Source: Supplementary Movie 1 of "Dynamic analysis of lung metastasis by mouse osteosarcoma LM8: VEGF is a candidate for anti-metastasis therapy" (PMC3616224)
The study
The authors compare two related mouse osteosarcoma lines, the highly metastatic LM8 and its parental line Dunn, in assays meant to mimic separate steps of metastasis, including growth as colonies in a three-dimensional matrix.

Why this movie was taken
It belongs to the 3D culture experiment. LM8 cells were cultured for 5 days in collagen 1 gel at 1.2 mg/ml, a soft gel (about 150 Pa) chosen to mimic lung stiffness; a stiffer 2.4 mg/ml gel was used elsewhere for comparison. Single greyscale panel, one colony. No fluorescent label is mentioned for this experiment; the paper describes phase-contrast and fluorescence imaging on an inverted microscope, so the bright-on-dark look is probably processed transmitted light, but this is unsure. No clock or scale bar is visible; the text mentions 10 h, but the frame interval is not stated.

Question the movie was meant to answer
How do the cells of an LM8 colony in soft collagen behave over time?

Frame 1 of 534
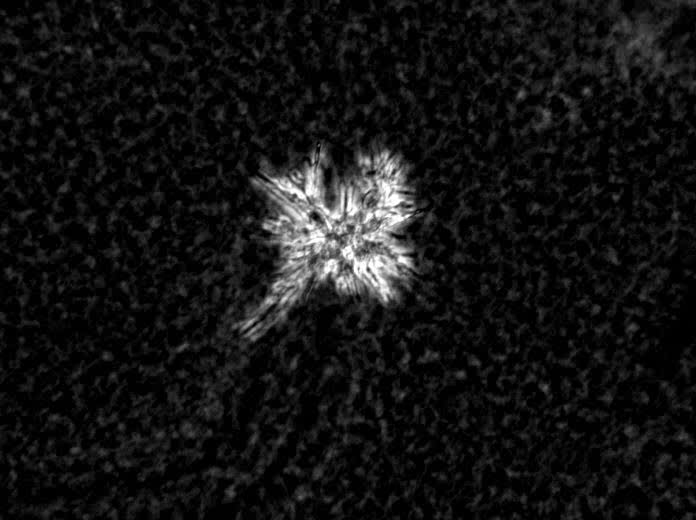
The system is a colony of LM8 cells, highly metastatic mouse osteosarcoma cells, embedded in a soft network of collagen I fibrils. Mesenchymal cells of this kind usually invade such gels by pushing out actin-rich protrusions, gripping fibrils through integrins and pulling with actomyosin; where pores are too tight, they can squeeze the nucleus through or cut collagen with membrane-bound proteases. A gel of about 150 Pa, chosen to mimic lung, yields easily to that pulling, so the cells can also remodel it. The movie asks whether cells stay packed as the colony grows, move outward together, or detach and disperse.

The colony is already invasive rather than a smooth, compact ball. Slender cells or processes radiate from a crowded core on nearly every side, and one multi-stranded bundle reaches much farther than the rest, which suggests that several cells share a track or follow a leader. Aligned collagen, drawn taut by traction, could contribute to these streaks, because the contrast is probably processed transmitted light and does not separate cell from matrix. No clearly detached cell is visible nearby, so invasion still appears connected to the colony. A single frame cannot show whether the arms are advancing, retracting or holding.

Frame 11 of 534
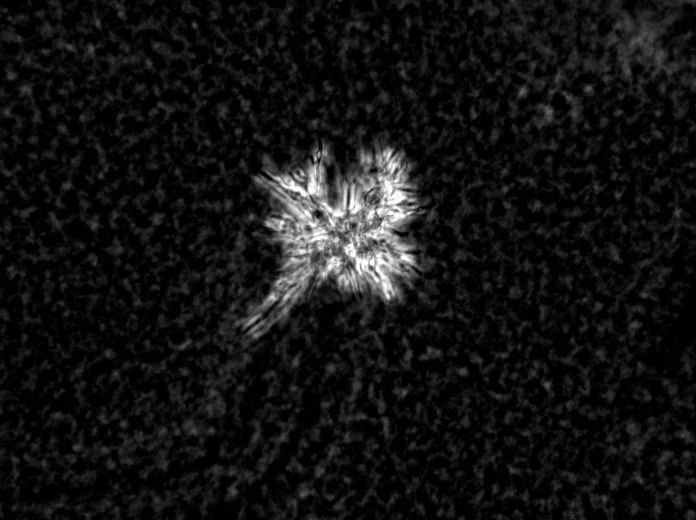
The colony is holding its branched, invasive form, with no net advance or retraction of its arms; the small displacement it shows is shared by the surrounding gel, so it is drift of the field and not movement of the colony. The long bundle keeps both its reach and its parallel strands, so it is a persistent structure rather than a brief probing extension. Steady integrin grip on the collagen, balanced by actomyosin tension, could hold it in place, although strained fibrils could also preserve the streaks.

The clearest local activity is along the thin process on the colony's upper edge, whose outer part becomes thicker and more sharply outlined while staying attached. Cytoplasm moving into it, or a cell shifting along it, would look like this, but so would a slight change of focus. If the 10 h in the text spans the movie, this interval lasts only about 11 minutes. Mesenchymal cells in collagen often move well under a micrometre per minute, so little outward progress is expected. No cell has detached.

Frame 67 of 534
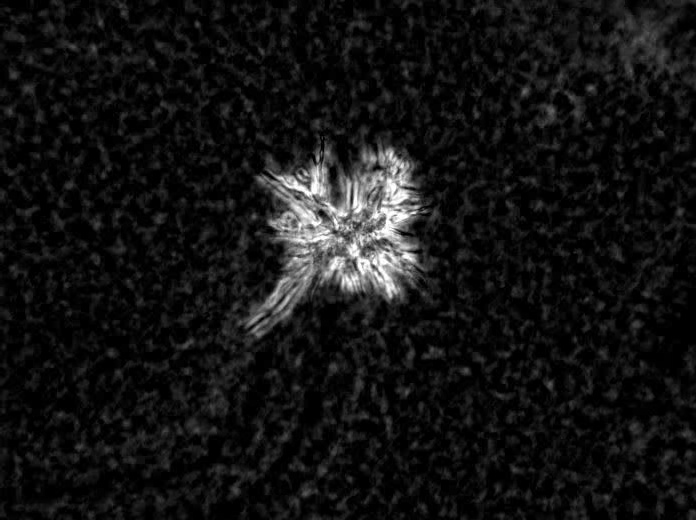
The LM8 colony is rearranging internally while its outline stays nearly fixed, so its cells are motile without yet dispersing. The fine pattern of the core keeps changing, and rounded outlines become clearer on the flank between the upper-left arm and the long bundle. Cells probably slide past one another and change shape there, though some may simply be moving into the focal plane.

The thin upper process first stays thick, then ends narrower, slightly beaded and reaching a little farther into the gel. That fits slow protrusion along a collagen fibril, with cytoplasm redistributed along it, and makes a focus change alone less likely as the explanation for its earlier thickening. The long bundle gains no reach, but its strands look smoother and more closely aligned, as sustained actomyosin tension could produce in cells, fibrils or both. If the movie spans 10 h, this took roughly an hour. No cell has detached.

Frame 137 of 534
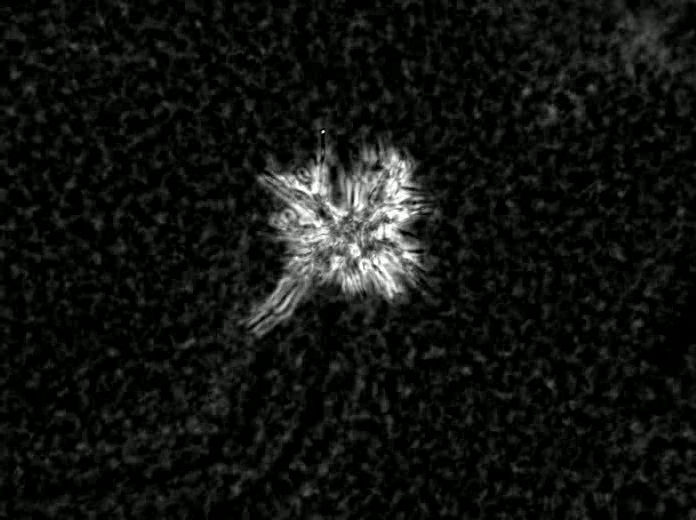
The LM8 colony keeps its anchored, branched form, and the clearest change is at the end of the thin upper process. The process stays straight and gains little or no reach, but a small, sharply refractile bead appears at its tip late in the interval, brightens quickly and then stays put. The tip has probably rounded into a thick knob, as when cytoplasm collects there or a small membrane bleb swells while protrusion stalls. A shed vesicle or a particle caught at the tip could look the same. The bead is far too small to be a whole cell leaving.

Inside the colony, cells continue to rearrange. A new rounded outline emerges in the lower part of the core, possibly a cell rounding up or moving into focus, while the rounded profile on the left flank persists. The strands of the long bundle shift against one another without advancing, so local remodelling continues around a stable attachment to the gel. No cell has visibly detached.

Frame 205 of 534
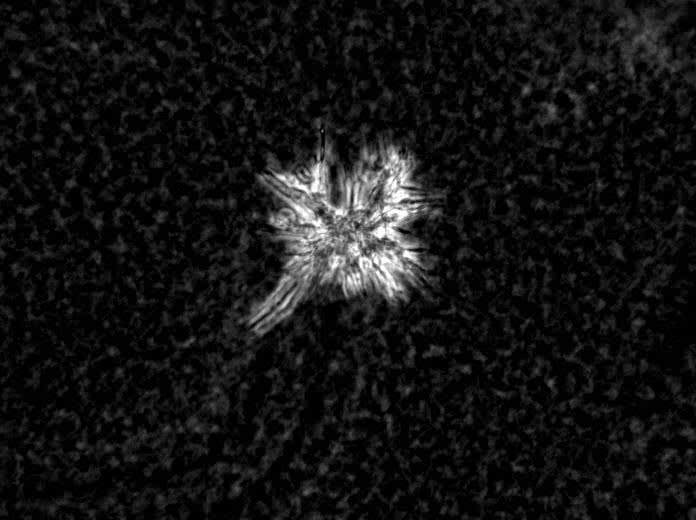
The LM8 colony is now probing the gel at two places on its edge while its main arms stay anchored. The larger advance is on the right flank, where fine, still faint processes lengthen steadily into the collagen, probably by actin-driven extension along fibrils, although newly aligned fibrils could look similar.

The thin upper process also resumes growth after its apparent stall, but gains less. Its refractile bead fades early and remains only as a faint spot, then the shaft thickens and its tip reaches slightly beyond that spot. A temporary swelling whose cytoplasm was redistributed as protrusion restarted would fit this better than a shed vesicle, though a small focus change could also dim the bead.

The long bundle gains no reach and its strands blend together, so the longest arm is not the one advancing now. In the lower core, the earlier rounded outline persists, so it is probably a lasting cell profile and not a brief rounding. No division or detachment is visible; local protrusion continues without dispersal.

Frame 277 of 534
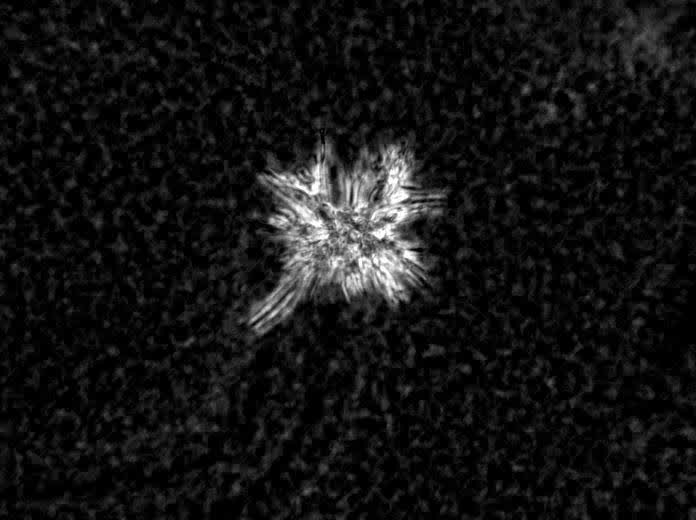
The LM8 colony now pushes outward mainly on its right flank, while its other long arms hold their reach. There, fine processes that already reached into the gel but looked faint and uneven resolve early into a straight, parallel pair or small group, extend slightly farther into the collagen and then persist. That persistence favours protrusions gripping and aligning fibrils over brief probing, although taut collagen beside the cells could supply some of the lines. The upper-right edge also creeps outward a little.

The thin upper process makes no further net gain: its shaft stays thick at first, then narrows, and its tip ends as a small, slightly widened knob. Its earlier advance therefore looks like one phase of a stop-and-go cycle, probably limited by adhesion at the tip. The long bundle's strands become more distinct without clear advance.

On the left flank, the rounded profile gradually breaks up into streaks, as if that cell elongated or left the focal plane. No cell has visibly detached.

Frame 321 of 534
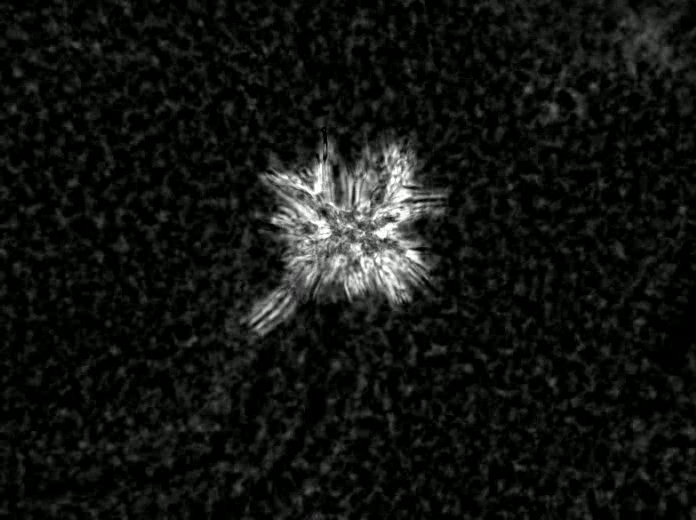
The LM8 colony's long bundle suddenly weakens where it joins the core, the first sign that this arm may be uncoupling from the colony. Its strands run continuously into the core for most of the interval; then, just before the current frame, those at the base fade to a dim, narrow neck while the outer part stays bright and in place. The speed suggests tension being released: cells could have let go of neighbours at the rear, or taut collagen could have slackened. The stationary tip argues against the whole arm retracting, and also against a forward step so far. The base may instead have tilted out of focus, and faint material still bridges the gap, so this is not yet detachment.

Elsewhere the colony holds steady. The thin upper process and the parallel processes on the right flank keep their reach, supporting stable adhesion there. In the lower core, small rounded profiles gradually sharpen, probably as cells reshape or move into focus.

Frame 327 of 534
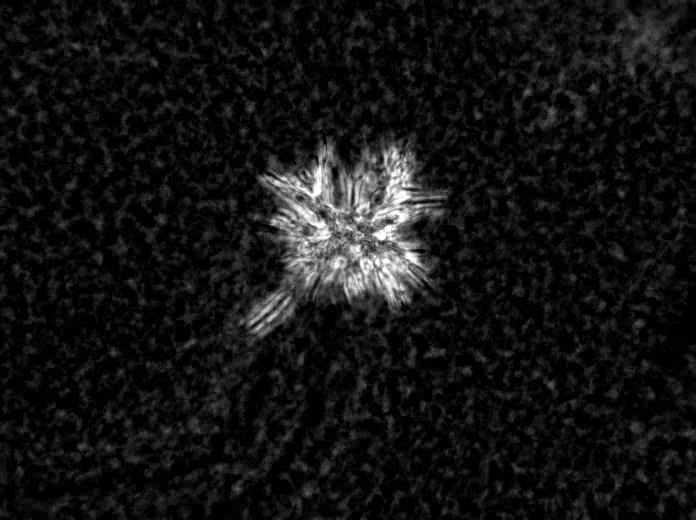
The LM8 colony's long bundle stays weakly joined to the core without separating. Its narrow base remains dim while the outer strands hold their position, so the weakening was not momentary flicker. If tension was released there, the outer part has neither recoiled nor crept forward, which suggests that its grip on the collagen is still sound. A lasting tilt of the base out of focus remains possible.

The thin upper process changes late and abruptly: its dark, knobbed tip holds at first, then fades, leaving a fainter end that appears slightly shorter. The tip may have lost adhesion and begun to retract. However, fine streaks on the left flank and upper-right edge sharpen over the same short interval, so a slight focal shift could explain both changes. The right-flank processes keep their reach, and the rounded profiles in the lower core persist and become clearer. No cell has visibly detached.

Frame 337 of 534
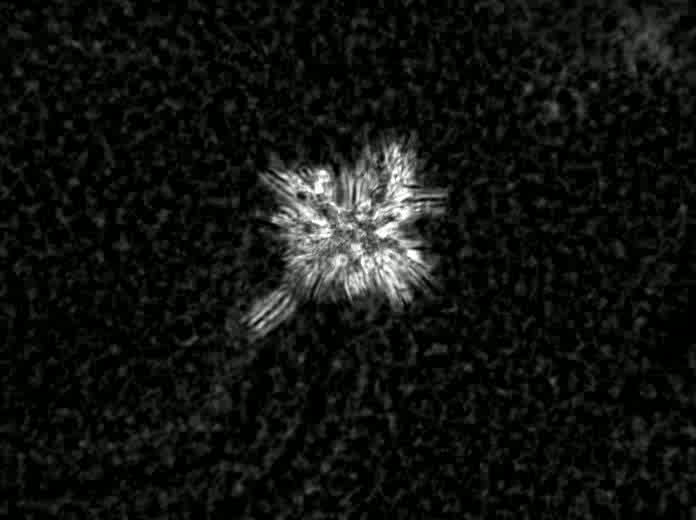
The LM8 colony is rapidly retracting its thin upper process, the fastest clear shape change so far. The process loses much of its outer length in the first half of the interval, then shortens more slowly until its remnant is a compact, bright, irregular mass level with the neighbouring arms. The tip probably lost its integrin grip on the collagen, letting actomyosin contraction and stored tension pull cytoplasm back toward the cell body, which would explain the thickened remnant. Recoil of a slackened fibril could have contributed.

The upper-left arm and right-flank processes stay sharp and keep their reach, so a focal shift, which I had left open at the last note, now looks unlikely. Slow, halting extension followed by quick collapse suggests that adhesion at the tip decides whether a protrusion survives. The long bundle holds its place despite its still-dim base, so this release is local. No cell has visibly detached.

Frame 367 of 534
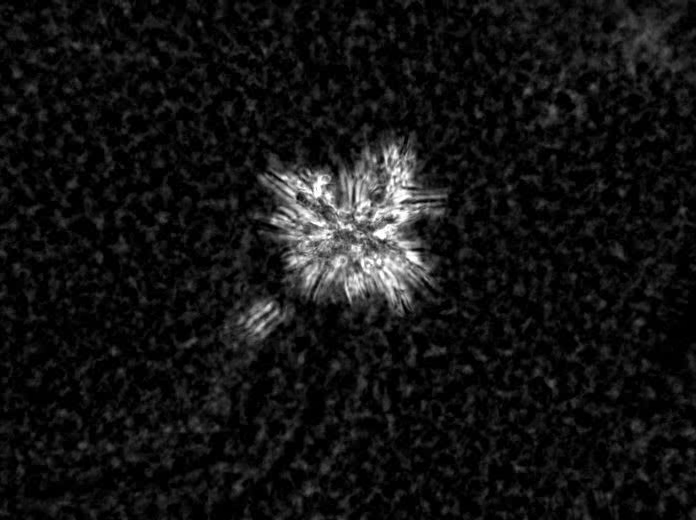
The LM8 colony appears to be losing its long arm as a separate unit: a dark gap now parts the bundle from the core, the first likely detachment in this movie. The bundle's inner end draws away steadily, first narrowing at the neck and then leaving a clear space, while its outer end edges forward much less. The arm therefore shortens mainly from the rear. This fits one or a few invading cells that keep their integrin grip in front while actomyosin contraction pulls in a rear freed from its neighbours. The gradual change looks more like rear retraction than elastic recoil, and it makes the earlier dim base look like the start of release. Its strands also blur and dim by the end, so the arm may be tilting out of focus, and a thin unseen tether could remain.

The collapsed upper process remains a compact remnant without regrowing, while the lower-right arm begins to lengthen clearly into the gel. Release at one arm thus coexists with new invasion from another part of the same colony.

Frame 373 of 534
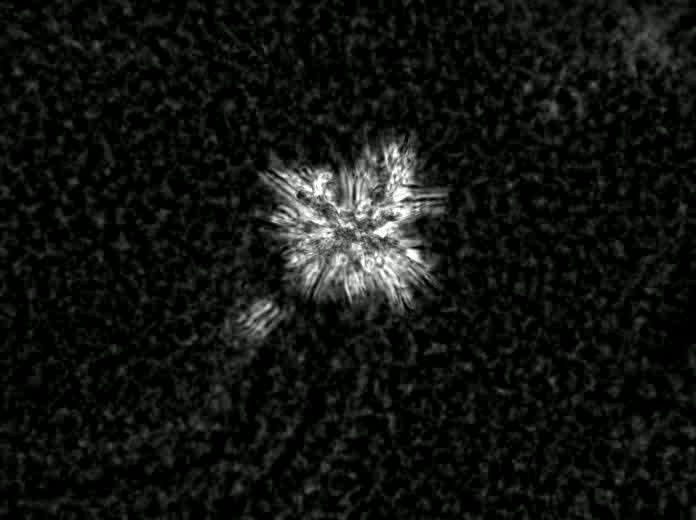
The separated arm stays apart from the LM8 colony, and its inner end still inches outward while its outer end hardly moves, so rear retraction continues slowly. The gap widens only by a small fraction of the arm's length, close to what changing fringes alone could produce. If the movie spans 10 h, only about 7 minutes pass here, so a small step is all that a mesenchymal cell in collagen would be expected to make. The arm does not spring back, which fits continued integrin grip on the gel in front, though a thin tether out of focus is still possible.

The arm's strands resolve into slightly finer, evenly spaced parallel lines. I earlier read such strands as several cells sharing a track, but a single elongated cell slightly out of focus could produce similar fringes, so the cell number is uncertain.

The compact remnant of the upper process shows no regrowth, and the right-flank processes keep their reach, so the rest of the colony remains anchored.

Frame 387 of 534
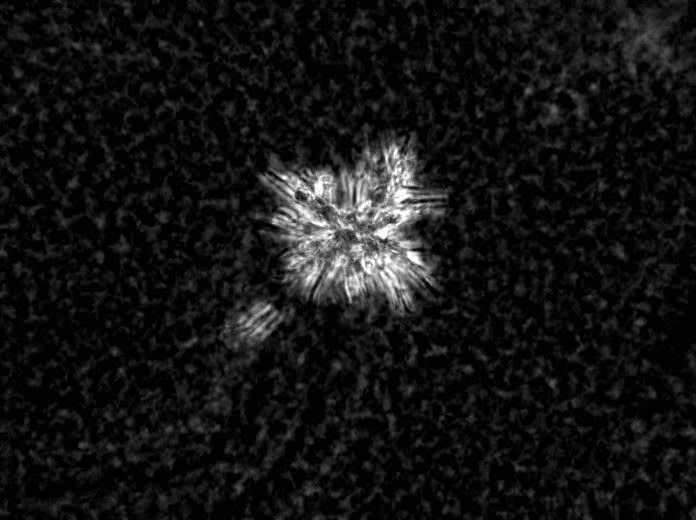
The separated arm now appears to extend forward into the collagen, away from the LM8 colony, while its rear holds nearly still. Faint strands become visible well beyond its former outer end, and the dark gap behind it persists. Because the strands also change spacing, a small tilt or focus shift could contribute, but that would probably alter both ends, and only the outer end gains reach. A leading protrusion advancing from a cell that has just pulled in its rear would fit, with integrins probably taking new hold on fibrils ahead. If the movie spans 10 h, about 16 minutes pass here.

In the colony, the upper-left arm and right-flank processes keep their reach, and the lower-right arm keeps the length it has just gained. No new protrusion replaces the collapsed upper process. Losing one arm has therefore not visibly destabilised its neighbours, as expected if each arm anchors to collagen independently.

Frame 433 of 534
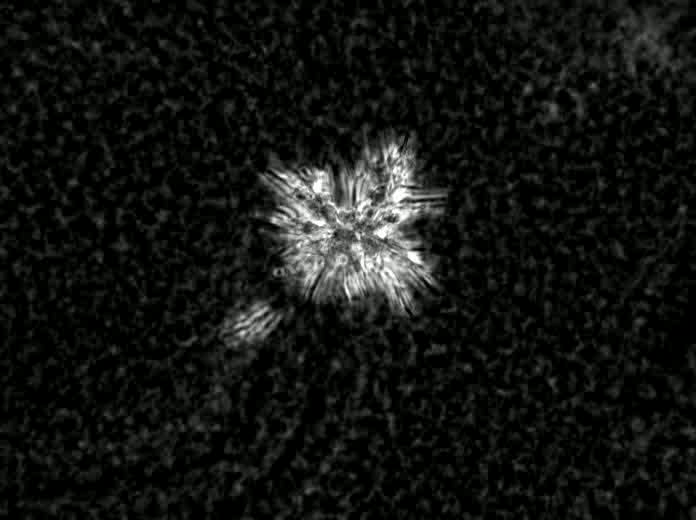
The LM8 colony is producing a small rounded body at its lower-left margin, near the site where the long arm separated. A faint outline there closes early into a sharp ring with a dark centre, then stays at the edge. It could be a swollen process tip, a shed vesicle or cell fragment, or a process seen end-on. If the movie spans 10 h, the ring lasts about half an hour, much longer than the minute or so typical of a cycling bleb. Without a scale bar, a small rounded cell cannot be excluded, and nothing shows it leaving.

Within the core, a dark rounded spot near the upper-left arm fades, so cells are probably still shifting or changing focal plane. The separated arm moves on slowly: its outer strands, faint before, become distinct farther into the gel, and its rear follows by a shorter distance, so the gap widens slightly. Because both ends shift the same way, slow crawling along the collagen fits better than stretching or a focus change. The colony's lower-right arm also keeps lengthening, so invasion continues both from the group and beyond it.

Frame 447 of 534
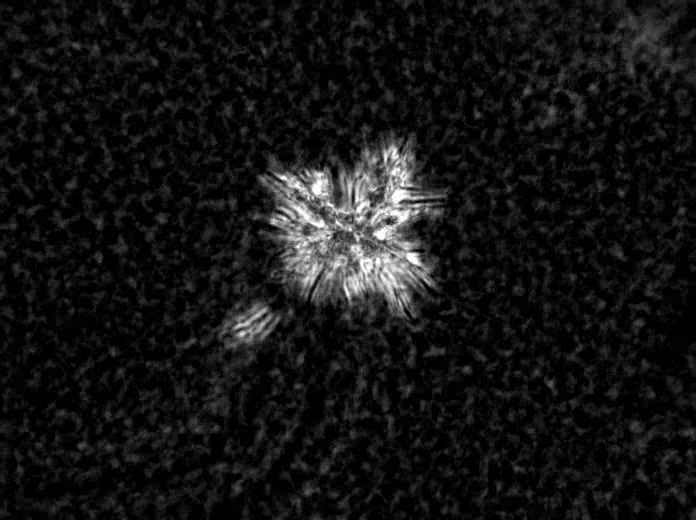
The LM8 colony is losing the small rounded body at its lower-left margin, which now looks like a temporary swelling rather than a cell preparing to leave. The ring keeps its dark centre at first, then opens quickly into a faint, curled outline at the same spot and dims further. A swollen process tip or large bleb whose membrane collapsed or was drawn back in would fit, and this makes the small rounded cell I left open less likely. A vesicle breaking up or drifting out of focus could look similar, but neighbouring processes stay sharp, so any focal change would have to be local to the body.

In the lower core, a small ring on the right side becomes clearer, consistent with continued reshaping or a change of depth. The separated arm neither closes its gap nor advances, and the right-flank processes keep their reach. Over roughly 16 minutes, if the movie spans 10 h, membrane at the margin remodels while adhesion to the collagen appears stable.

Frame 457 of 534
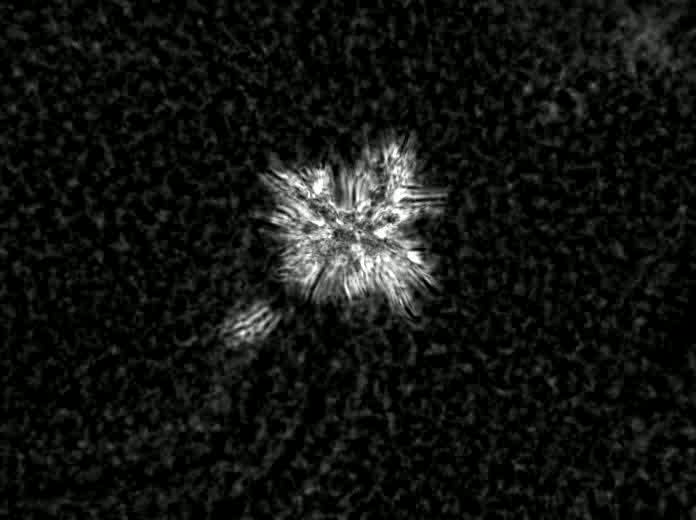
The LM8 colony is holding its shape, with only small changes at its margin and inside the core. The last trace of the rounded body at the lower-left margin loses its curled outline and becomes hard to tell from the neighbouring streaks. Because nothing appears in the gel beside it, this supports a swelling that collapsed or was drawn back in over a fragment that left, although drift out of focus is not excluded. In the lower core, the ring that had just become clearer loses its crisp outline, so it was probably a passing change of cell shape or depth and not a cell settling into a rounded state.

The separated arm keeps both its gap and its reach, and the upper-left and right-flank processes stay extended. If the movie spans 10 h, about 11 minutes pass here, too short to show that the arm has stopped migrating, but consistent with continued anchorage to the collagen.

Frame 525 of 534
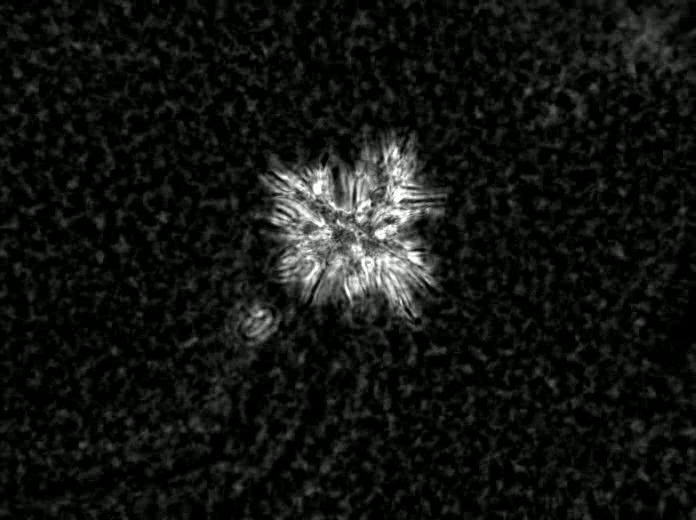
The cell body that left the LM8 colony as the long arm has rounded up, giving up its elongated, invasive shape. It stays stretched at first, then abruptly becomes compact: its inner end draws in slightly first, and its outer end then pulls back much farther, so the body loses about a third of its length. It then remains round, ringed by fringes that are probably optical.

The cell has probably lost its integrin grip, above all at the front, letting cortical actomyosin pull the body into a ball. If the movie spans 10 h, this takes about 12 minutes and the round state lasts over half an hour. A switch to amoeboid movement, entry into mitosis or early death could look the same, but no division, blebbing or fragmentation is visible. My earlier reading of several cells sharing this arm now looks less likely than one cell, and its anchorage was not lasting.

The colony keeps its other arms, and the lower-right one ends slightly longer, so the release is local. A small ring sharpens again in the lower core, suggesting continued reshaping or a change of depth.

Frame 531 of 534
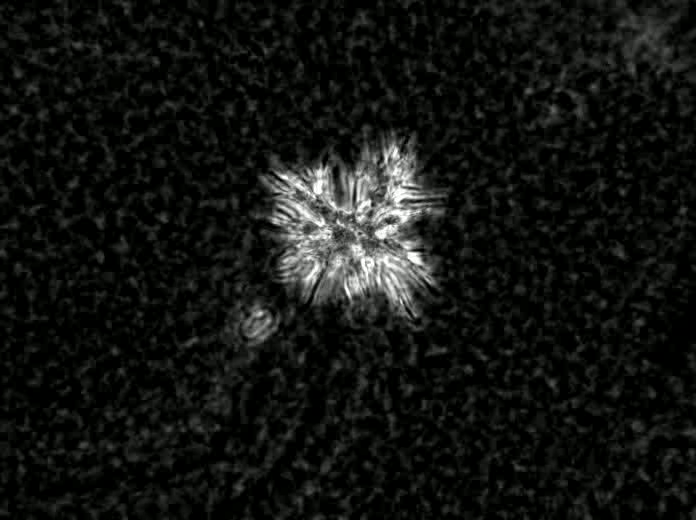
The cell that left the LM8 colony stays rounded and in place, neither extending a new protrusion nor rejoining its neighbours. It looks marginally fainter, a change too small to separate from focus. If the movie spans 10 h, only about 7 minutes pass here, so this adds little beyond showing that the rounded state is stable. Mitosis remains possible, since mammalian cells often stay round for half an hour to an hour before dividing, but no cleavage is visible, and in collagen gels many invasive mesenchymal cancer cells stay elongated through division (PMC4872764). Nor is there the blebbing or fragmentation that would favour death, or the movement that would favour an amoeboid switch.

The colony also keeps its shape: the upper-left, lower-right and right-flank processes hold their reach, and the small ring in the lower core persists. Most arms therefore still appear anchored to the collagen. With the movie almost over, one cell has probably separated and crept a short way outward before rounding, but this movie has not shown it travelling farther.

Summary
LM8 cells invade collagen by extending processes that probably grip fibrils through integrins, while actomyosin contraction pulls against that grip. An arm's fate should depend on whether its adhesion holds. Times assume that the movie spans 10 h, which is not confirmed; it contains about 107 distinct images, which would then be roughly 5.6 minutes apart.

The colony starts with radiating arms and keeps most of them throughout. Its core keeps changing in texture, probably as cells shift, although changes of depth contribute. The thin upper process lengthens in stop-and-go steps until about frame 205 (3.8 h), then collapses into a compact remnant within minutes by frame 337 (6.3 h). Right-flank processes extend mainly between frames 137 and 277 and persist, and the lower-right arm lengthens clearly from about frame 337 onward. The long lower-left arm weakens at its base by frame 321 (6.0 h) and is parted from the core by frame 367 (6.9 h). It then creeps outward, front first, by about a third of its own length in all, before rounding up near frame 490 (9.2 h) and staying round. The rest of the colony visibly stays together.

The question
The movie answers the question partly. The LM8 colony behaves as an anchored, invasive group whose cells extend and retract processes individually. It spreads slowly as it does so: apart from the two lost arms, its footprint grows by about a fifth, chiefly on the right flank, upper right, lower margin and lower-right arm. This spread could come from protrusion or from growth; no division was seen. Dispersal is rare here, with one probable separation (intact at frame 205, narrow-necked at 337, apart at 433), and the separated cell moves only a short way before rounding up (531). A thin tether outside the focal plane cannot be excluded. One colony, without a Dunn or stiffer-gel comparison, cannot show whether this behaviour reflects metastatic potential or matrix stiffness.

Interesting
First, the separated cell rounds up only after creeping outward for about two hours. This could be mitosis, an amoeboid switch or early death; many mesenchymal cancer cells in collagen divide without rounding (PMC4872764), so rounding alone is weak evidence for mitosis. I am confident of the rounding but not of its cause. Longer imaging with a histone reporter and a caspase dye would separate these, and myosin inhibition would test whether contraction drives it.

Second, the upper process extends slowly and collapses quickly. Adhesion failure at the tip could set its lifetime; I am moderately sure, because its neighbours stayed sharp. Paxillin and actin reporters with labelled collagen would show whether adhesions disappear before retraction and whether fibrils recoil.

Third, losing two arms leaves neighbouring arms in place, and the lower-right arm even advances while the long arm separates. Each arm may be anchored independently, or released tension may favour advance elsewhere. This rests on two events, so confidence is low to moderate. Laser-cutting single arms while tracking fibrils or embedded beads would test whether tension is shared across the colony.

